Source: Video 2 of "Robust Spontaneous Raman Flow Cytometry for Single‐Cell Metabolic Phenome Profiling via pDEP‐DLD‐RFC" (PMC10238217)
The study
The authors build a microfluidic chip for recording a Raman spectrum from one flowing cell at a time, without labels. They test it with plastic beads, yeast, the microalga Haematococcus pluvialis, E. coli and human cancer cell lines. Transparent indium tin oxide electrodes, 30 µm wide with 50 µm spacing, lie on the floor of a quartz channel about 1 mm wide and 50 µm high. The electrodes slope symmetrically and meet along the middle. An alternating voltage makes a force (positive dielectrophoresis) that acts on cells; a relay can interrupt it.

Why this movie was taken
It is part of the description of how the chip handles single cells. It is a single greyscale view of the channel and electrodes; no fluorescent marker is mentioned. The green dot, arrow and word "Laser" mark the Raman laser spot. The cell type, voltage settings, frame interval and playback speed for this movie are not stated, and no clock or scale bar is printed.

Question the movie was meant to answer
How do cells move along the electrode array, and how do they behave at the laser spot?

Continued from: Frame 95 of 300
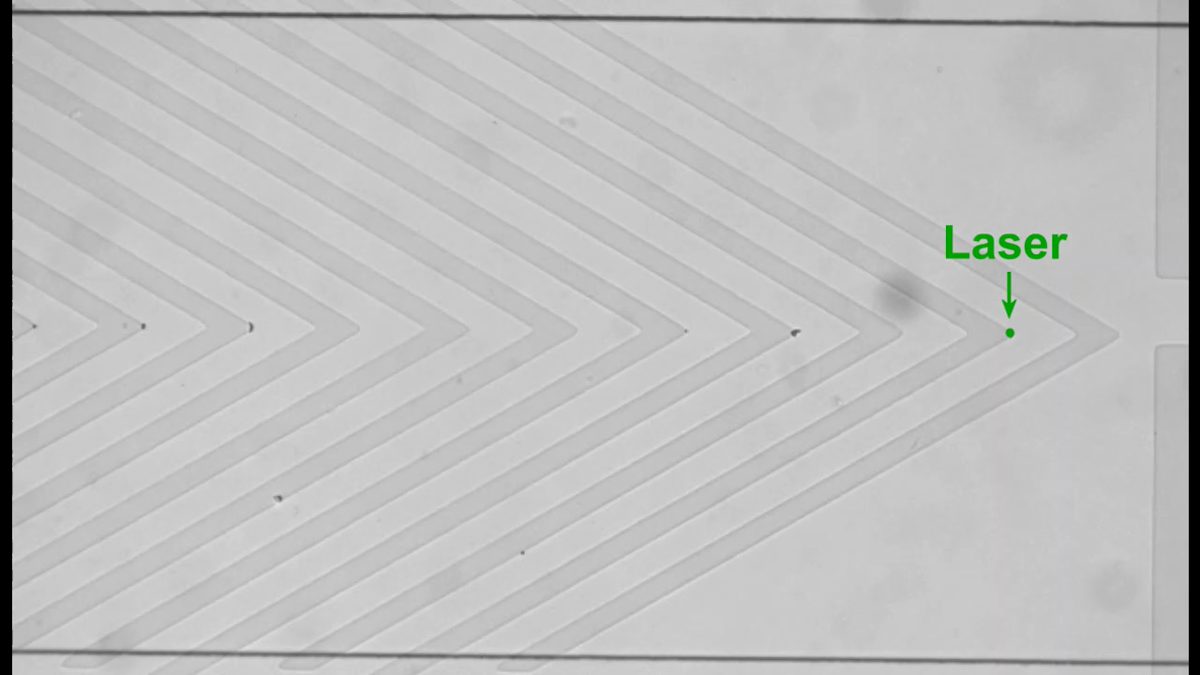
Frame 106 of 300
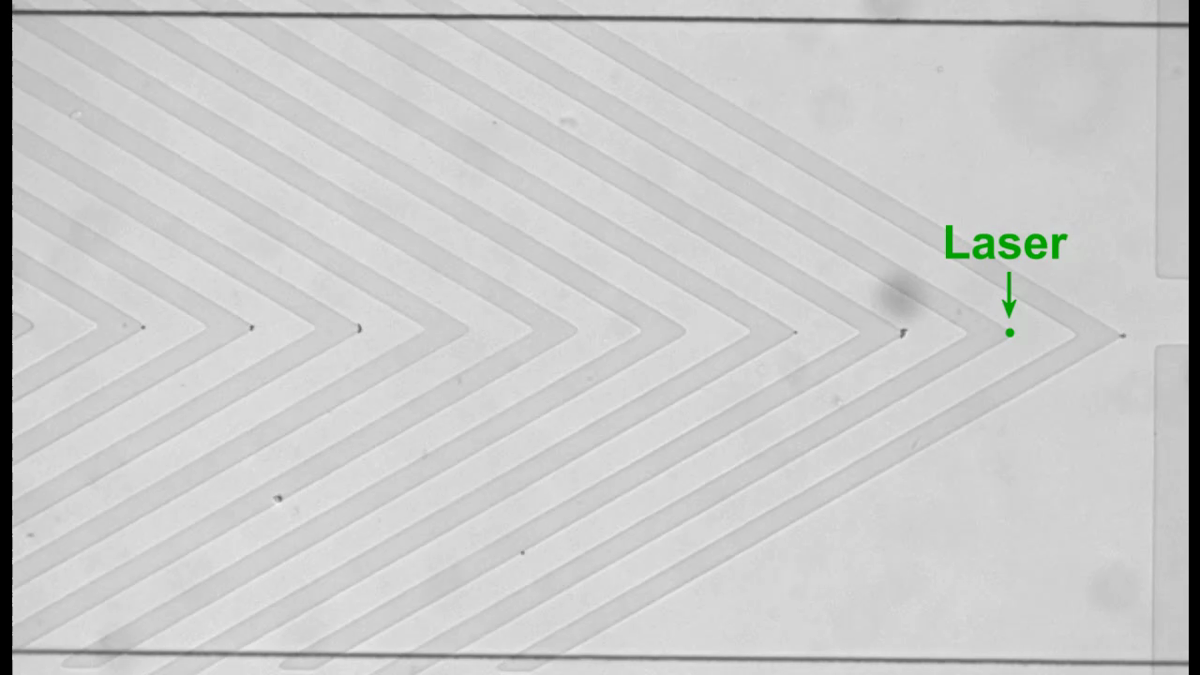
The ratchet has moved the line one more tip, and the last electrode has now shown that it can hold a cell. On release, the slower single cell emerged from under the laser marker, confirming that it had been held there. It drifted to the final tip and has stayed there instead of slipping into the downstream gap. Slow travel or late arrival does not explain this by itself, because an earlier small cell crossed the same tip just as slowly while the others were already held, yet it was not caught. This cell may polarise more strongly or ride closer to the floor, where the tip's pull is greater; a change in voltage or flow is also possible and is not reported here.

The laser is probably empty, because the vacant tip has advanced into it. The leading pair is next: its leader stopped at the tip first, and the trailing cell then drifted in beside it. The upstream pair likewise separated, tilted and regrouped as an arc. Shared tips thus persist through successive cycles, and the next release may bring two cells into the beam.

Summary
The chip moves cells by alternating hold and release. During holds, positive dielectrophoresis probably pulls polarised cells to the electrode tips and balances drag, while off-midline bodies keep passing (frame 3). By frame 5 all midline cells are let go together, as expected if the relay cuts the voltage. They drift at unequal speeds and stop one by one at the next tip (frames 6–9), probably because the voltage has returned. The cycle repeats about every 10 frames, giving ten single-tip steps by frame 106, and continues later, where skipped frames prevent an exact count.

Cells take turns at the laser: the elongated cell before frame 31, small cells after frames 9 and 31, the large cell at frame 79 and a slower cell at frame 95. A pair is then held in the beam together (frames 113–117). Shared tips form when a second cell reaches a tip that is still occupied (frames 68–71, 80–81). Cell order and empty tips are conserved through frame 106, but at frame 205 one cell of a pair stays behind on release and is joined by the cell following it. Two bodies on the lower arms never move.

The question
The movie answers this largely. Transport is clear: cells advance along the midline in stop-and-go steps, normally one electrode spacing per release (frames 1, 6, 9, 31, 106). Focusing is mostly complete before cells enter view. One unheld body creeps along and moves about halfway toward the midline (frames 136–192), which could be weak deflection. The companion focusing movie shows cells gathering along the arms and midline with the field on and spreading again with it off, so the field does the focusing.

At the laser, cells stop during the hold and leave on release, as at other tips (frames 79–118). No laser-specific response is visible, so the electrode tip, rather than optical trapping, probably holds them. Single occupancy is usual but not guaranteed. The marker hides most held cells, so their stay is often inferred from disappearance and later emergence. Voltage, real timing, spectra and cell health are not shown.

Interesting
1. Cells sharing a tip separate on release and regroup at the next (frames 79–106), so firm adhesion is unlikely; I am confident. Tip crowding is enough to explain it, and dipole attraction between cells, known near other electrodes [PMC4094478], may help. Varying cell density, voltage and frequency would separate these, and spectra from the pair in the beam would show whether signals mix.

2. Drift speed looks like a lasting trait of each cell. One small cell covers about a fifth of a spacing per frame in each of its steps (frames 4–48), and the large cell about twice that (frames 4–88). Size or height could explain this, so drift might serve as a free size readout. The difference is clear but its cause is not. Tracking cells and beads of known size with height-resolved imaging would test it.

3. The final tip lets six cells pass up to frame 90, two of them with a brief slowing, then holds one at frame 102 and many later ones. When two share it, one slips off (frames 123–127). Slow drift alone does not decide this, because an equally slow cell passed during a hold (frame 49). Polarisability, height or an unreported change in voltage or flow could; confidence is low. Logging the relay and voltage, and staining live and damaged cells, would separate these explanations.

